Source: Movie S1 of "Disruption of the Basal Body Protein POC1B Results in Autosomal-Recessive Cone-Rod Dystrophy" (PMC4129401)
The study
The authors found POC1B variants in people with retinal dystrophy and tested the role of the gene in vision by injecting zebrafish embryos with antisense morpholinos (MOs) against poc1b.

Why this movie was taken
It is the representative recording for the control MO (directed against a human β-globin intronic mutation). One larva, 4 days postfertilization, is mounted upright in 3% methylcellulose in a small dish inside a rotating drum 8 cm in diameter with black and white vertical stripes (36° each), and is filmed through a stereomicroscope. Single panel, no fluorescent markers. Printed clock runs from 0 to 1 min 10 s. The drum turns at 0–30 s (counterclockwise by the protocol), rests at 30–40 s, and turns at 40–70 s (clockwise). Scale not given.

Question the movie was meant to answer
Do the eyes of this larva move in relation to the drum rotation, and if so when and in which direction?

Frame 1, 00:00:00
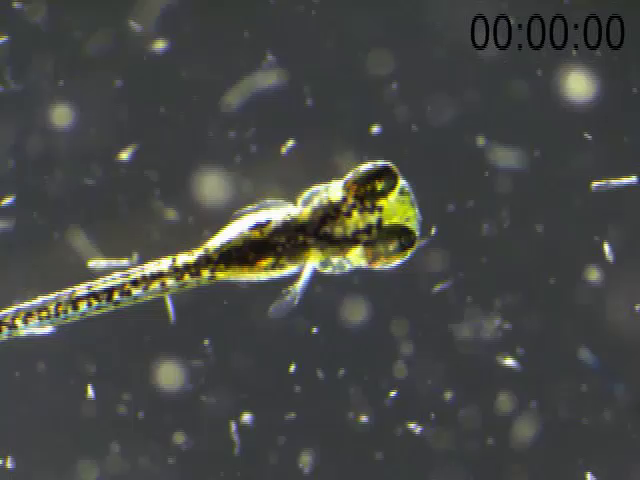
The system is the optokinetic reflex of a 4-day-old zebrafish larva, which turns the eyes with a moving scene to keep its image steady on the retina. At this age vision is known to depend mainly on cones. Their outer segments are modified cilia built from basal bodies, where POC1B sits. Cone signals pass through bipolar and ganglion cells to the pretectum, which detects whole-field motion and drives the oculomotor and abducens neurons. These pull on the medial and lateral rectus muscles, producing slow following turns broken by fast resets in the opposite direction. The drum tests this whole chain, so eye movement shows that it works, while its absence alone would not locate a fault in cones. A control morpholino should leave POC1B intact, though nothing in the frame confirms the treatment.

The larva lies dorsal side up with a straight trunk, melanophores along its back and one pectoral fin held out, so gross development looks normal. Both eyes are large and dark with retinal pigment, and their elongated outlines let their angles be measured against the body axis. This frame gives only a starting posture; whether the eyes are already following the stripes cannot be told yet.

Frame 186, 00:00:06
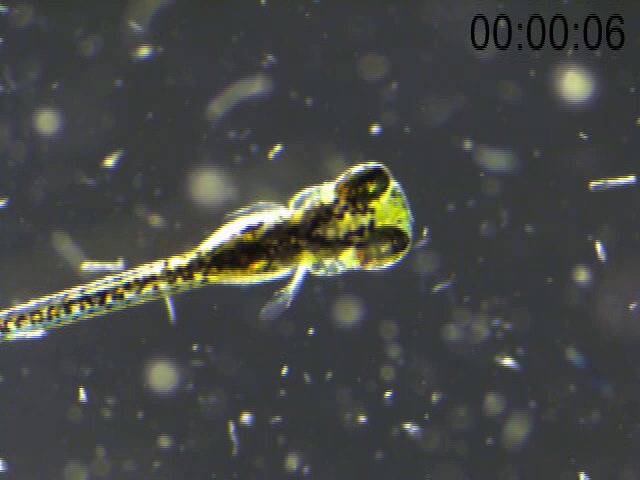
The larva starts optokinetic nystagmus within the first seconds. Both eyes are still until about 1.4 s, then turn slowly counterclockwise relative to the trunk, the left eye's front end swinging outward and the right eye's inward. At 3.1 s they flick back together, follow counterclockwise again and are reset once more at 5.6 s. This frame falls about half a second after that second reset, so the posture resembles the start although two cycles have passed.

The slow direction matches the protocol's drum direction and is what linked following would give, with the left lateral rectus and right medial rectus pulling together. The early pause may be reflex latency or a drum that started a little late; the stripes are out of view. The trunk makes no swimming bend and the pectoral fin keeps its posture. The head and trunk shift together with nearby particles in the medium, which suggests passive carriage in the methylcellulose, so only eye angle relative to the body counts as a visual response.

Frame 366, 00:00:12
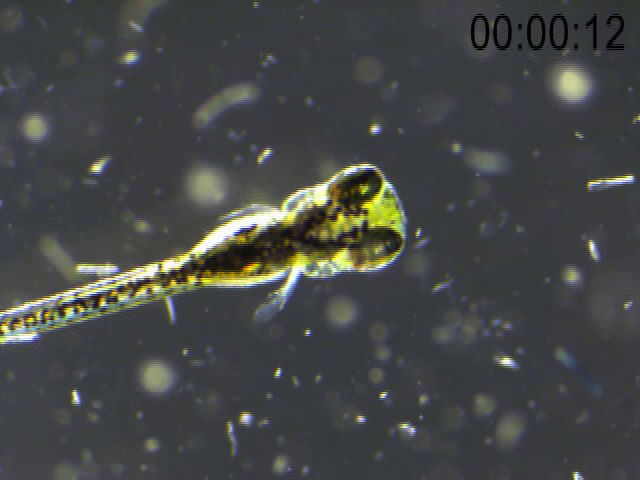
The larva continues its optokinetic nystagmus, so the early cycles were the start of a regular response. From about 6 to 8 s both eyes turn counterclockwise relative to the trunk, the left eye's front end swinging outward and the right eye's inward. They flick back at 8.2 s, turn slowly again until about 11.9 s and are being reset at 12 s, where this frame falls. Cycles last about 2.5 to 4 s, and each return takes only about 0.4 s.

During the slow phase, pretectal motion signals probably drive the left lateral and right medial recti. As the eyes near the end of their range, hindbrain saccade circuits probably switch drive to the opposing muscles, recentring the gaze so tracking can resume. Spontaneous saccades typically alternate sides, so repeated resets in one direction favour visual drive. The slow direction matches the protocol's drum direction, though the stripes are out of view. The trunk and pectoral fin hold their posture, so swimming does not cause this.

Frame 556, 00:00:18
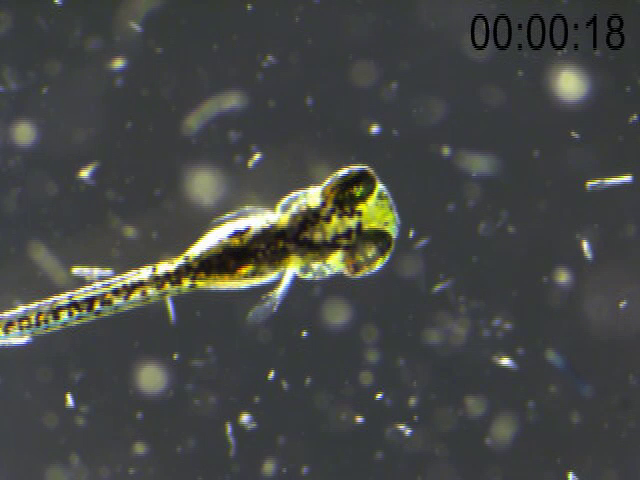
The larva keeps tracking, and its eyes stay coupled. From 12 to 14 s both turn slowly counterclockwise relative to the trunk, and by 15 s they have jumped back. They then turn the same way again until 18 s, when the left eye's front end points well outward and the right eye's inward. This frame therefore catches a slow phase far from centre, with no reset yet.

The repeated cycle of about 3 s supports continuing visual drive. In other zebrafish work, each eye responds best to motion from back to front, so the right eye probably supplies the stronger motion signal here. To move the eyes together, left abducens motor neurons probably contract the left lateral rectus, while abducens internuclear neurons crossing the midline excite the right oculomotor neurons that drive the medial rectus. The body only drifts along with the surrounding particles, and the trunk shows no swimming bend.

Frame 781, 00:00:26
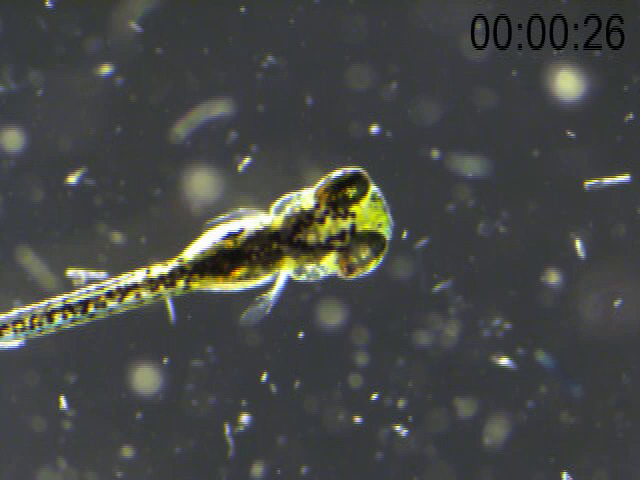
The larva sustains optokinetic nystagmus, but its following slows late in the first rotation. The eyes jump back together at 18.7 s, turn slowly counterclockwise relative to the trunk until about 22.9 s, reset by 23.3 s and follow again until 26 s. This frame catches them far into another slow phase, the left eye's front end outward and the right eye's inward. The cycle from 18.7 to 23 s lasts 4.3 s, against about 2.5 s near the start. The right eye's following speed has fallen by roughly a third, although its resets remain as large.

Slow-phase speed is known to decline during sustained optokinetic stimulation in larvae, which has been attributed to habituation and set-point adaptation [PMC6910917]; that may be happening here, though drum speed cannot be checked. The right eye, which sees back-to-front motion, also turns farther in each cycle than the left, as expected if it supplies the stronger signal. During resets, hindbrain burst neurons probably excite the right abducens pool briefly while inhibition silences the left. The broad 36° stripes demand motion detection rather than fine acuity, so subtle cone defects could escape this test. The trunk remains straight, without swimming.

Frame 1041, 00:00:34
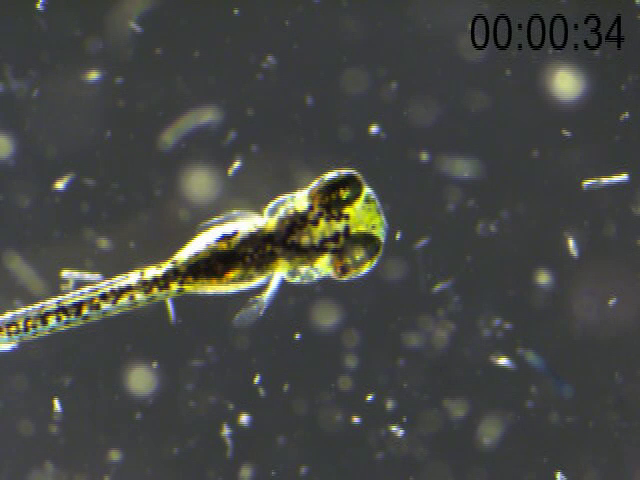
The larva stops cycling its eyes when the drum is due to rest. After 26 s both eyes probably make one last reset, turning back clockwise relative to the trunk by 28 s, then swing counterclockwise again by 30 s. From 30 to 34 s they stay near that turned posture, the left eye's front end outward and the right eye's inward, with no clear further cycle. Earlier cycles took 3 to 4 s, so this pause strengthens the case that stripe motion drove them, although brief movements could fall between views.

Without image motion, pretectal slow-phase drive should fall. The eyes do not visibly drift back to centre, so hindbrain integrator neurons probably sustain firing in the left abducens and right medial rectus motor neurons. The stationary stripes probably help, because any drift would create retinal slip that the reflex opposes. Trunk and head shift together with nearby particles, without swimming.

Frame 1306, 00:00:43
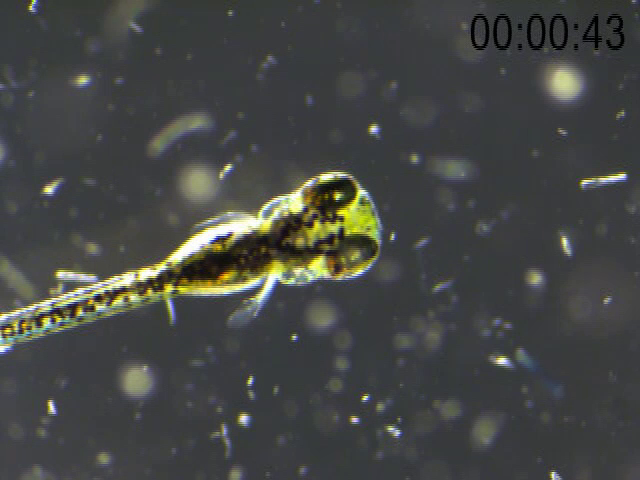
The larva holds its gaze through the rest period, then begins following the opposite way after the scheduled drum reversal. From 34 to about 41.8 s both eyes stay close to their counterclockwise-turned posture, with no reset and only a degree or two of drift back toward centre. From about 41.9 s they turn clockwise relative to the trunk, the left eye's front end inward and the right eye's outward, and they are still turning in this frame. In darkness, larval eyes are known to drift back within a few seconds [PMC5050213], so the long hold fits integrator activity stabilised by sight of the stationary stripes.

The new turn is a smooth ramp lasting well over a second, unlike the resets, which finish in about 0.4 s, so it is a slow phase and not a recentring saccade. It matches the protocol's clockwise motion. Pretectal drive would pass to the right lateral and left medial recti, with the left eye, now seeing back-to-front motion, probably supplying the stronger signal. Turning starts nearly 2 s after the scheduled switch, through reflex latency or a late drum. The trunk remains straight, without swimming.

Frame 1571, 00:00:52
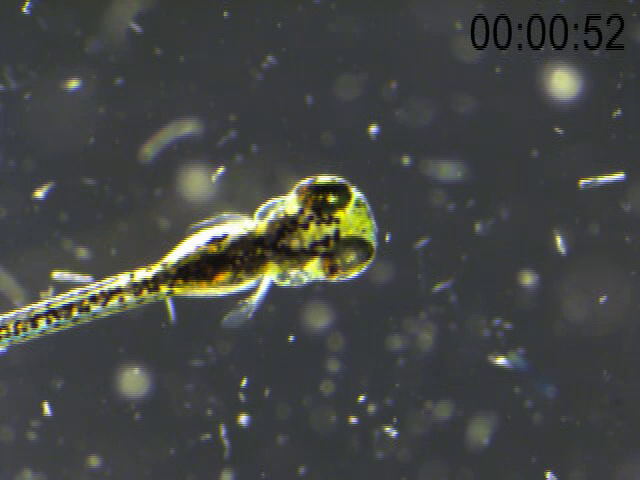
The larva now shows full nystagmus in the reversed direction. Both eyes continue turning clockwise relative to the trunk until 44.8 s, are reset counterclockwise within about 0.4 s, turn slowly clockwise again until 49 s and are reset by 49.5 s. They then turn clockwise steadily through 52 s, the left eye's front end moving inward and the right eye's outward, so this frame lies late in a slow phase.

The switch matches the scheduled drum reversal and argues against a fixed one-way oscillator. In other zebrafish work, separate pretectal neurons prefer opposite directions, so a different set has probably taken over, driving the right lateral and left medial recti, with left-going bursts resetting the eyes. The left eye now swings much farther in each cycle than it did in the first rotation, which fits its new back-to-front view. Tracking both ways suggests working motion circuits and eye muscles for either direction. The trunk stays straight, without swimming.

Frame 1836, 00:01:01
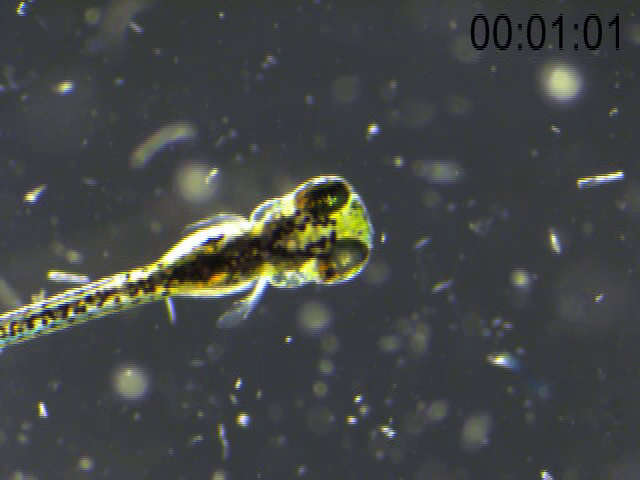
The larva sustains its reversed optokinetic nystagmus, now past 20 s into the scheduled clockwise rotation. Both eyes are reset partway counterclockwise at 53 s, turn clockwise until 56.1 s and jump back by 56.5 s. They then follow clockwise through 60 s, the left eye's front end moving inward and the right eye's outward, before another reset at 60.8 to 61.2 s. This frame therefore catches them just after a reset, with the left eye more nearly in line with the trunk, not tracking counterclockwise.

Cycles of about 3 to 5 s overlap those in the first rotation, so both directions drive repeated following and resetting. The two eyes have changed roles, however: the left eye's swings are at least about half as large again as during counterclockwise rotation, while the right eye's are no larger. That fits a reflex in which each eye follows back-to-front motion best. Each passing stripe edge probably changes cone glutamate release, and bipolar and direction-selective ganglion cells pass the signal to the pretectum. Continued cycling implies that cones recover quickly enough to encode successive edges. The trunk stays straight, so swimming contributes nothing.

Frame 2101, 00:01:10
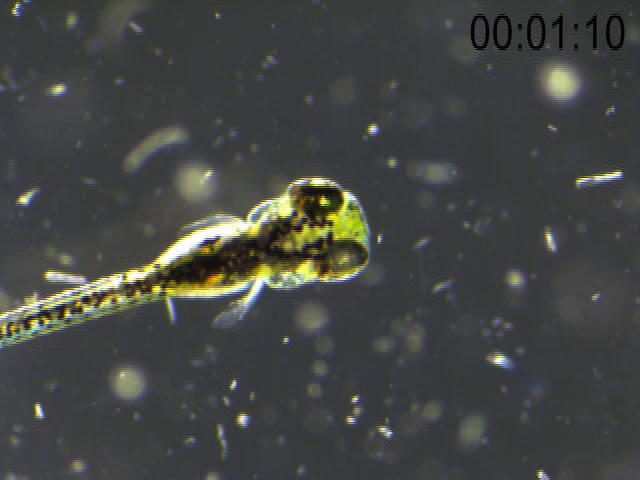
The larva keeps its reversed optokinetic nystagmus going to the end of the scheduled clockwise rotation. From 61 to 65.6 s both eyes turn steadily clockwise relative to the trunk. They are reset counterclockwise by 66 s, then follow clockwise again, so this frame catches them late in a slow phase, with the left eye's front end inward and the right eye's outward. The cycle from 60.8 to 65.6 s lasts almost 5 s, against 3 to 4 s shortly before, and the left eye follows about a fifth more slowly, so tracking again weakens with continued rotation, probably by adaptation.

Across the recording, the eyes follow in the protocol's drum direction, hold during rest and reverse with the drum. That pattern implies a working path from photoreceptors through pretectum to eye muscles. Cones probably supply the input, so their outer segments must function well enough to detect broad stripes. The result fits a control larva, but one animal cannot confirm the treatment or exclude mild cone loss. The trunk stays straight, without swimming.

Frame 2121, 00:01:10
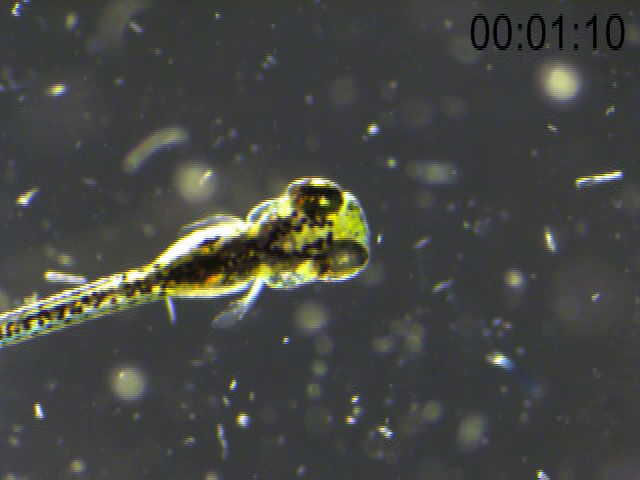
The larva is still following clockwise at the end of the scheduled rotation. Over this last interval, less than a second by the clock, both eyes turn only another one to two degrees, the left eye's front end farther inward and the right eye's farther outward, with no reset yet. This is slower than the average of the same slow phase, which has now lasted about 5 s.

The slowing may reflect eyes nearing the end of their range, where elastic pull from the orbit rises, or fading pretectal drive. A drum coming to rest at 70 s is another possibility, although the eyes earlier kept following for almost a second past the scheduled stop. Continued drive to the right lateral and left medial recti probably holds them at this extreme, the farthest clockwise turn so far. The slow movement shows neither fatigue nor loss of vision by itself, and the earlier evidence for following in both directions stands.

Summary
The larva stabilises its view with the optokinetic reflex. From other work, cones supply vision at this age, retinal signals reach pretectal motion neurons, and these drive the eye-muscle motor neurons. Hindbrain burst neurons probably produce the fast resets. From about 1.4 s both eyes turned slowly counterclockwise together and flicked back within about 0.4 s, at roughly 3.1, 5.6, 8.2, 12, 15.3, 18.8, 23 and 27.4 s. They followed counterclockwise once more until about 30.7 s and held that turned posture until about 41.8 s, with a degree or two of drift toward centre and no reset. From 41.9 s they turned slowly clockwise, with counterclockwise resets near 45, 49, 53, 56, 61 and 66 s; another reset was starting as the recording ended, just after 70.7 s. The trunk never made a swimming bend, and slow drift of the body with nearby particles does not explain the changes in eye angle.

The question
Yes, the eyes move with the scheduled rotation. They follow counterclockwise in the first period, hold during the rest and follow clockwise in the second. Each change comes about 1 to 2 s after the scheduled time, through reflex latency or an offset between clock and drum. The frames at 18 and 34 s show the left eye's front end outward and the right eye's inward; 70 s shows the opposite turn, and 61 s a reset. The study's other larva, recorded for comparison, shows no such cycles. The movie answers timing and direction of eye movement clearly, but the link to the drum only partly, because the stripes are out of view and drum timing comes from the protocol. It cannot confirm the morpholino, tracking accuracy or normal cones.

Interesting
1. The larva held an off-centre gaze for about 11 s at rest, whereas larval eyes in darkness drift back within a few seconds [PMC5050213]. Integrator neurons, stabilised by sight of the stationary stripes, may sustain muscle drive. The hold is certain, its cause less so. Switching to darkness during rest, under infrared filming, should reveal drift if vision was stabilising gaze.

2. The eyes changed roles with direction. The right eye swung farther than the left during counterclockwise rotation, and the left eye's swings grew clearly during clockwise rotation. This fits the known stronger response to back-to-front motion [PMC6910917]. The change is fairly certain, exact angles are not. Covering one eye at a time would test it.

3. Following slowed within each rotation: cycles lengthened from about 2.5 to over 4 s in the first and from 3 to 4 s to about 5 s in the second. Adaptation of the motion signal could explain this, but drum speed is unseen. A drum-position signal and longer rotations would separate the two.

4. Eye tracking continued without swimming, although whole-field motion can also evoke swimming in larvae. The head and trunk turned only about 2° counterclockwise during the first rotation and about 1° back in the second, which may be weak steering or passive drift. Rotation may recruit eye circuits selectively, or methylcellulose may suppress tail movement. Comparing rotation with forward motion in tail-free, head-fixed larvae would help.

